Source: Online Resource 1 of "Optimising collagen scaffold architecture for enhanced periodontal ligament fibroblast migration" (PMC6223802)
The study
The authors make freeze-dried, cross-linked bovine type I collagen scaffolds with different pore structures, seed them with primary human periodontal ligament fibroblasts, and test how pore structure relates to cell movement.

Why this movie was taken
It is one of six time-lapse movies used to track single cells in the seeding plane. The frames are labelled "Scaffold 1"; this is probably scaffold I1 (isotropic pore space, mean pore size about 52 µm), but the caption does not say so. Cells carry a red fluorescent label from a lentivirus (CytoLight Red) and appear orange-red; the grey image is presumably bright field, showing the scaffold. Single panel, confocal microscope system, scaffold turned so that the seeded surface faces the plate base, filmed after overnight culture. Images every 2 h; the printed clock runs from 0 to 1 day 22 h (the text states a 42 h period). Scale bar 100 µm.

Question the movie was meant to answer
How do individual fibroblasts move, and what shapes do they take, within this scaffold over about two days?

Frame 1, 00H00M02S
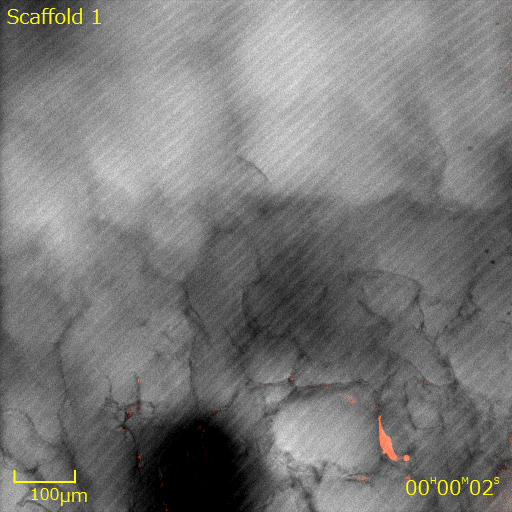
The system is a primary human periodontal ligament fibroblast living in a porous type I collagen scaffold. In the body these cells maintain the collagen fibres that anchor tooth to bone. Here they meet collagen as thin walls around open pores, so a cell must crawl along the struts or bridge the gaps. Fibroblasts generally grip collagen through integrins, extend actin-driven protrusions, and use actomyosin contraction to pull the body forward and release the rear. The movie asks how pore walls shape that cycle, with the lentiviral label marking the cells.

After overnight culture, one fibroblast is clearly in focus. It is already attached and spread into a spindle about 80 µm long, tapering to a point beside a large pore, and its long axis roughly follows the pore edge, which suggests guidance by the wall. A thin process at its other end reaches a round labelled body about 10 µm across, possibly a swollen tip, a shed fragment or a small separate cell. Fainter patches nearby may be cells out of focus, whereas the weak speckle tracing the struts is probably collagen autofluorescence. Most of the visible scaffold is unoccupied, leaving this cell room to move, but one frame cannot show its direction or which end leads.

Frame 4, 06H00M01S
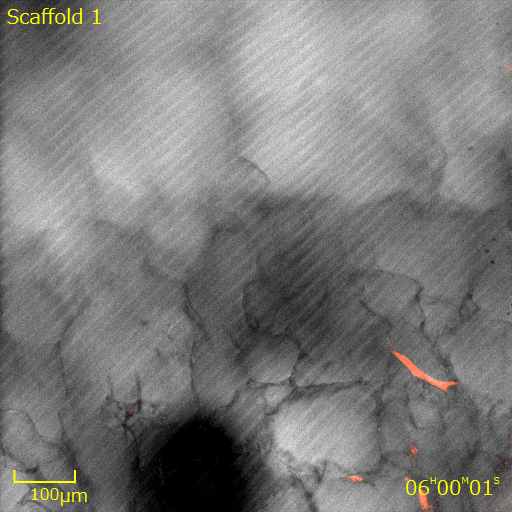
The fibroblasts are actively crawling through the pore network, switching between compact, branched and spindle shapes. The long spindle now crossing between two struts is probably not the one described at the start. A faint, probably out-of-focus patch at the large pore's upper edge likely became a compact, stubby-armed cell at the pore corner by 2 h, then a spindle in the neighbouring pore by 4 h. If so, its body moved about 80 µm in 2 h. It then slowed: its rear stayed near one strut on a thin process while its other end thickened, advanced about 30 µm and forked where it meets the next wall. That suggests fresh adhesions forming before the rear lets go.

The original spindle became part of a branched mass at the pore's lower corner, perhaps two overlapping cells, and cannot be followed with confidence at 2 h sampling. The round body stayed put until 4 h while that cell changed shape, so a swollen tip now seems less likely than a fragment or separate cell.

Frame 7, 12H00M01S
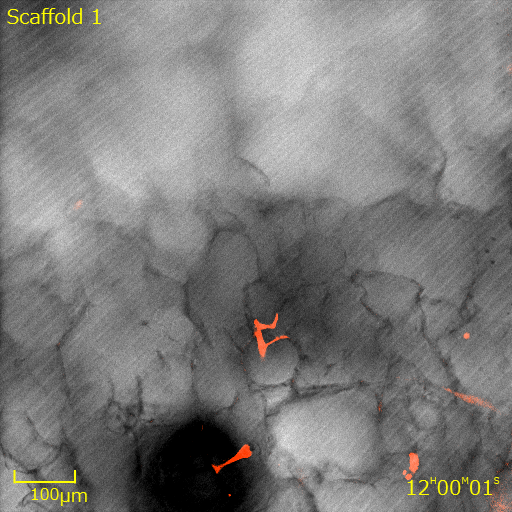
The fibroblasts keep crawling, and they do so in steps rather than steadily. By 8 h the spindle that forked against the next wall has let go of the strut above: its rear tip now lies about 65 µm away at the large pore's corner, while its body has moved only about 20 µm and its front has spread into a broad, ragged edge, probably a lamella gripping the collagen. It then narrows, passes that strut and, between 10 and 12 h, draws its thin rear forward about 65 µm, consistent with contraction pulling the rear free. It dims as it goes, perhaps because it is sinking out of focus.

At 10 h another fibroblast spans the large pore, stretched about 160 µm between opposite walls, probably anchored only at its broad, forked ends. By 12 h it has gone, and a branched cell lies on a small pore's rim. They could be the same cell, but that would need roughly 200 µm in 2 h, so arrival from another depth is as likely.

At the edge of the opaque black disc, probably trapped air, a compact cell extends a forked process and reaches about 70 µm in length by 12 h, probably probing for new footholds.

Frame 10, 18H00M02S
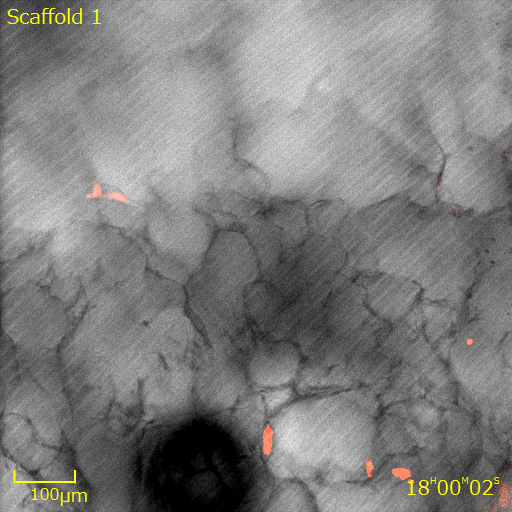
The fibroblasts alternate between spreading to grip the collagen and rounding up, probably as adhesions release. By 14 h, the branched cell on the small pore's rim fills in between its arms, forming a broad, many-pointed sheet across several struts. By 16 h it is gone and a compact oval lies about 125 µm away on another strut, perhaps the same cell after detaching and moving, though at 2 h sampling it could be another arriving from depth. The oval is itself gone by 18 h.

The cell at the black disc's edge draws in its forked process and shifts toward the large pore, so that end was a trailing or abandoned protrusion rather than a lead. It is probably the cell aligned along the pore wall at 18 h, after a dim appearance there at 16 h, perhaps at another depth. That orientation again suggests contact guidance.

At upper left a new fibroblast appears, first as two patches joined by a faint thread at 16 h, then by 18 h as a forked cell lying along a strut. The round body seen beside the first spindle has not been recognisable since 4 h. A similar body now lies about 28 µm from its place, but a faint one was already there at the start, so the first body's nature stays open.

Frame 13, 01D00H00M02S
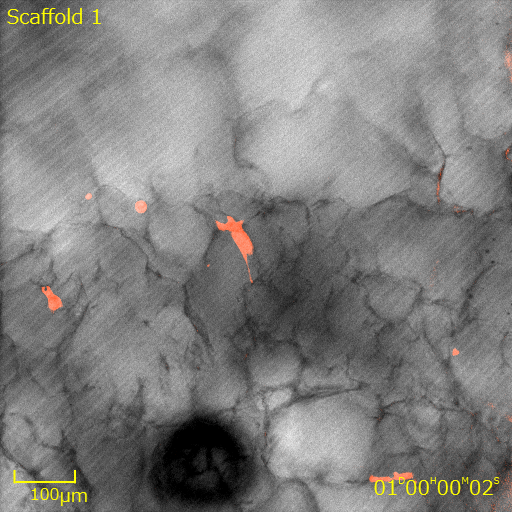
One fibroblast appears to settle a tug-of-war between two ends. A short, partly dim cell enters focus at the dark region's edge by 20 h, probably from another depth, and stretches about 170 µm across the struts by 22 h. By 24 h its end in the dark region has let go, while the other, still at the neighbouring pore's wall, has broadened into a many-pointed front with a thin tail. Stronger adhesion there probably let contraction pull the body over. The cell at the far left, new by 20 h, extends a long process and withdraws it with little net movement.

The forked upper-left cell collapses to a compact body by 20 h and a 20 µm sphere by 24 h, leaving a small labelled remnant where one end had been, probably torn off during retraction. Detachment or death fits better than mitotic rounding, usually about an hour, but neither is proven.

A small round body in a pore at the right, first clear at 12 h, has shifted about 30 µm since 18 h without changing size much, which would suit a passively carried fragment. The black disc, nearly constant until now, shrinks from about 168 to 143 µm across, consistent with trapped air dissolving.

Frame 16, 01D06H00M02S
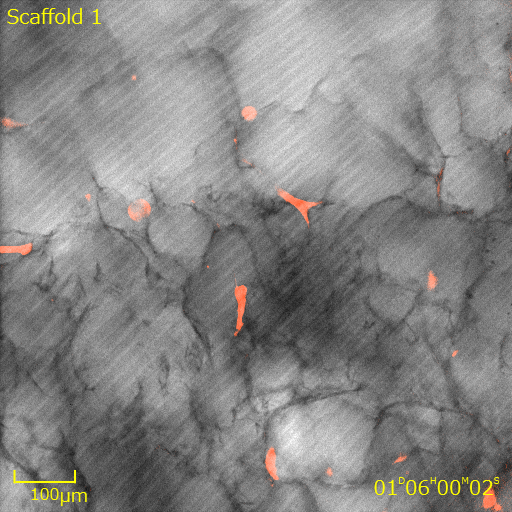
One fibroblast reverses direction, so the tug-of-war won by its front at the neighbouring pore's wall was only temporary. It first gathers its tail and becomes compact there by 26 h. By 28 h it stretches about 160 µm back toward its former tail position and, by 30 h, has released the wall and drawn its body down between the pores. Either end can evidently lead, probably depending on which adhesions hold under contraction.

The rounded cell at upper left swells from about 20 to 37 µm across and becomes paler and patchy. If it is a true sphere, that is roughly a six-fold volume gain, which favours osmotic swelling and death over mitosis. Its remnant stays put.

A fibroblast appearing at the dark region's upper edge by 28 h becomes three-armed by 30 h, gripping nearby struts. The origin of a new sphere further up is unknown.

The black disc shrinks and vanishes, probably a trapped air bubble dissolving, which would open that pore to medium and cells.

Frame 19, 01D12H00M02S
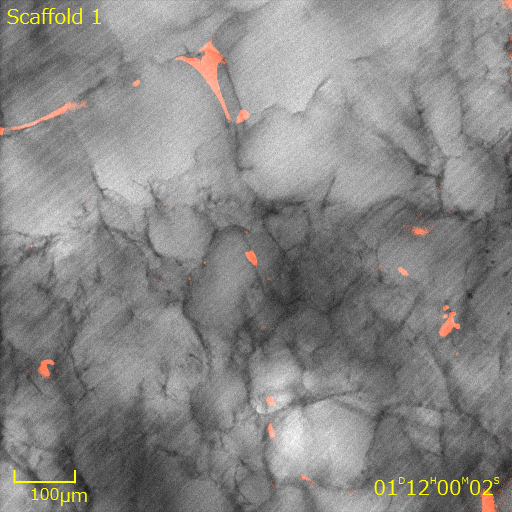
A fibroblast now climbs a scaffold wall, probably by gripping ahead, pulling its body up and re-gripping. A broad, many-pointed sheet covers a wall junction at 34 h, and by 36 h it has moved about 90 µm up the wall, with a forked front and tapered tail. Its origin is less clear. The three-armed cell becomes a spindle by 32 h, with its bulk in the dark region and a thin process reaching the strut below the junction, so it may have pulled itself up by what looked like its tail. That would need a body jump of about 185 µm in 2 h. The sphere, at about 20 µm across as large as a rounded cell, lay where the sheet appears. It may instead have re-spread, leaving the smaller, pointed body seen there at 36 h.

The swollen cell disappears by 32 h, consistent with lysis, though it could have floated away.

The cell that reversed may have crossed the neighbouring pore and followed its rim at about 70–80 µm per 2 h, again suggesting contact guidance. However, dim labelled bodies near its 30 h position could be that cell sinking out of focus.

Near the upper-left edge, a short cell lying on a strut stretches to about 145 µm by 36 h, extending a process toward the next wall.

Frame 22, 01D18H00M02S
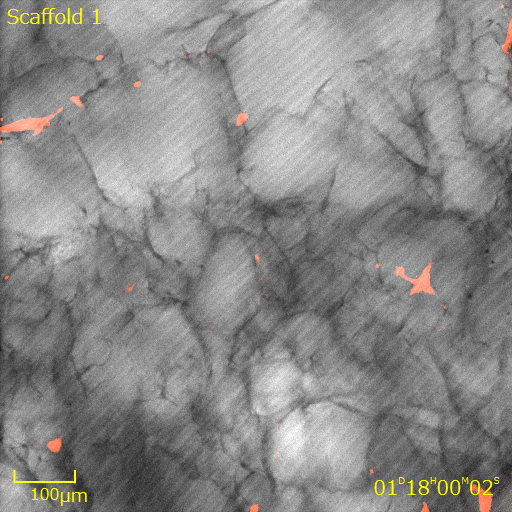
The fibroblasts keep crawling and leave small labelled pieces behind. The climbing cell turns at the junction and by 38 h stretches about 150 µm along the upper rim of the pore, again suggesting contact guidance. By 40 h only specks mark its path; it probably left the focal plane, though detachment is possible. The pointed body beside its former tail stays put throughout, favouring a shed fragment or non-motile cell.

The cell near the upper-left edge has withdrawn its process by 38 h, and a piece remains at the strut where the tip had been, probably torn off while still adherent. The cell then extends back by 40 h and broadens by 42 h, so the withdrawal was not a permanent retreat.

At right, a compact cell disappears by 40 h as a dim streak appears about 90 µm away; by 42 h a many-armed cell grips there. They may be one cell that released, moved and re-spread. One arm meets a small body already present, perhaps by overlap.

The lower-left cell travels about 80 µm by 38 h and 65 µm more by 40 h, where it shows as broken patches, then nearly stops and becomes compact by 42 h.

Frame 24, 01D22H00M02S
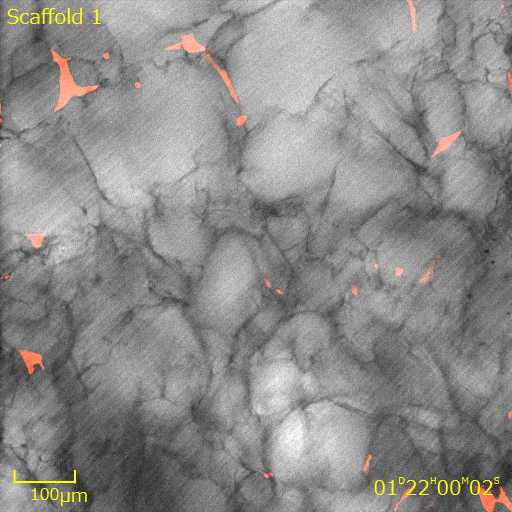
The fibroblasts are still migrating at the end of the movie. The cell near the upper-left edge finally advances: by 44 h it reaches the piece left on the strut and forks, one arm along that strut and one down the next pore wall. By 46 h it has dropped the lower arm, released its rear and raised its body about 50 µm into a three-armed form, so one set of adhesions evidently won. Because that piece no longer appears separate, "torn off" is less certain; it may have stayed joined by an unseen thread.

A cell reappears at the junction where the climber vanished and extends an arm about 100 µm along the wall. If it is the climber, leaving focus fits better than detachment.

The right-hand many-armed cell has drawn in its arms by 44 h. A compact, elongated body about 35 µm from its former centre is probably that cell, contracted and perhaps partly out of focus, while a small body along the path of one arm may be a retraction remnant. By 46 h a dim streak lies at the small body's place instead, so the two cannot be told apart. The lower-left cell probably dims at 44 h, then re-spreads about 140 µm from its 42 h position, suggesting movement through depth.

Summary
Periodontal ligament fibroblasts crawl through the collagen network by extending processes, gripping walls and drawing in the rear. In other work, integrin adhesions, actin protrusion and actomyosin contraction drive this cycle, and fibroblasts typically move discontinuously, with abrupt retractions of a narrow rear (PMC10881163); only cell shape and position are visible here. At 0 h one clear spindle lies beside the large pore. By 6 h a spindle crosses between struts; it then shifts its rear to the pore corner by 8 h and pulls it forward about 65 µm by 12 h. At 10 h a cell spans the large pore. Between 22 and 24 h a cell stretched about 170 µm releases one end, then reverses by 30 h. One upper-left cell rounds by 24 h, swells and disappears by 32 h, probably dying. From 34 to 38 h a fibroblast climbs a wall and turns along a pore rim. By 46 h cells are still changing shape and position, and more labelled bodies are in view than at the start, although some are probably fragments or came into focus as the scaffold shifted.

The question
The movie answers partly. Fibroblasts move in steps, alternating between stretching and pulling in, often along walls (18, 36–38 h), sometimes across pores (10 h), and can reverse (24–30 h). The likelier tracks give about 50–95 µm per 2 h during fast phases, with little net movement between. Shapes include spindles (0, 6 h), branched cells (12, 46 h), broad sheets (14, 34 h), compact bodies (16, 26 h) and spheres (24 h). Shape seems to track the stage of movement. However, 2 h gaps and one focal plane leave many identities uncertain. Two companion movies of other scaffolds also show spindles and many-armed cells lying along walls, so these shapes are not special to this scaffold; speeds were not compared, so pore size cannot be credited as the cause.

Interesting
1. Small labelled bodies remain where cell ends had been (20, 38, perhaps 44 h). Adhesions may outlast the thin process, so retraction tears it. At roughly 10 µm across, they are larger than migrasomes, about 0.5–3 µm (PMC11473597). Moderately sure of tearing at 20 h, less so later; hidden threads or separate small cells are possible. Imaging every few minutes with membrane, nuclear and adhesion markers would test this.

2. The rounded cell swells from about 20 to 37 µm (24–30 h) and vanishes by 32 h. This suggests failed volume control and lytic death, which in other work brings swelling and membrane rupture (PMC11564778). Fairly sure it is not mitosis, less sure of lysis, since it could float away. A membrane-impermeant DNA dye, plus caspase and chromatin reporters, would separate these.

3. Pore walls across most of the field sharpen gradually, already detectably by about 16 h and continuing past 40 h, whereas the two companion scaffolds stay about equally sharp. This scaffold therefore probably settled or deformed through the focal plane, and the upper pores, with almost no label until 26 h, may owe some cell "arrivals" to that. It is not the whole story, because labelled area also rises in the companions. The black disc shrinks slowly from about 174 to 168 µm by 18 h, then faster, and is gone by 30 h, as a dissolving bubble would; lost buoyancy could add to settling. Fairly sure of the focus change, low confidence in its cause. Z-stacks with fiducial beads, cell-free and degassed scaffolds, and myosin inhibition would test it.

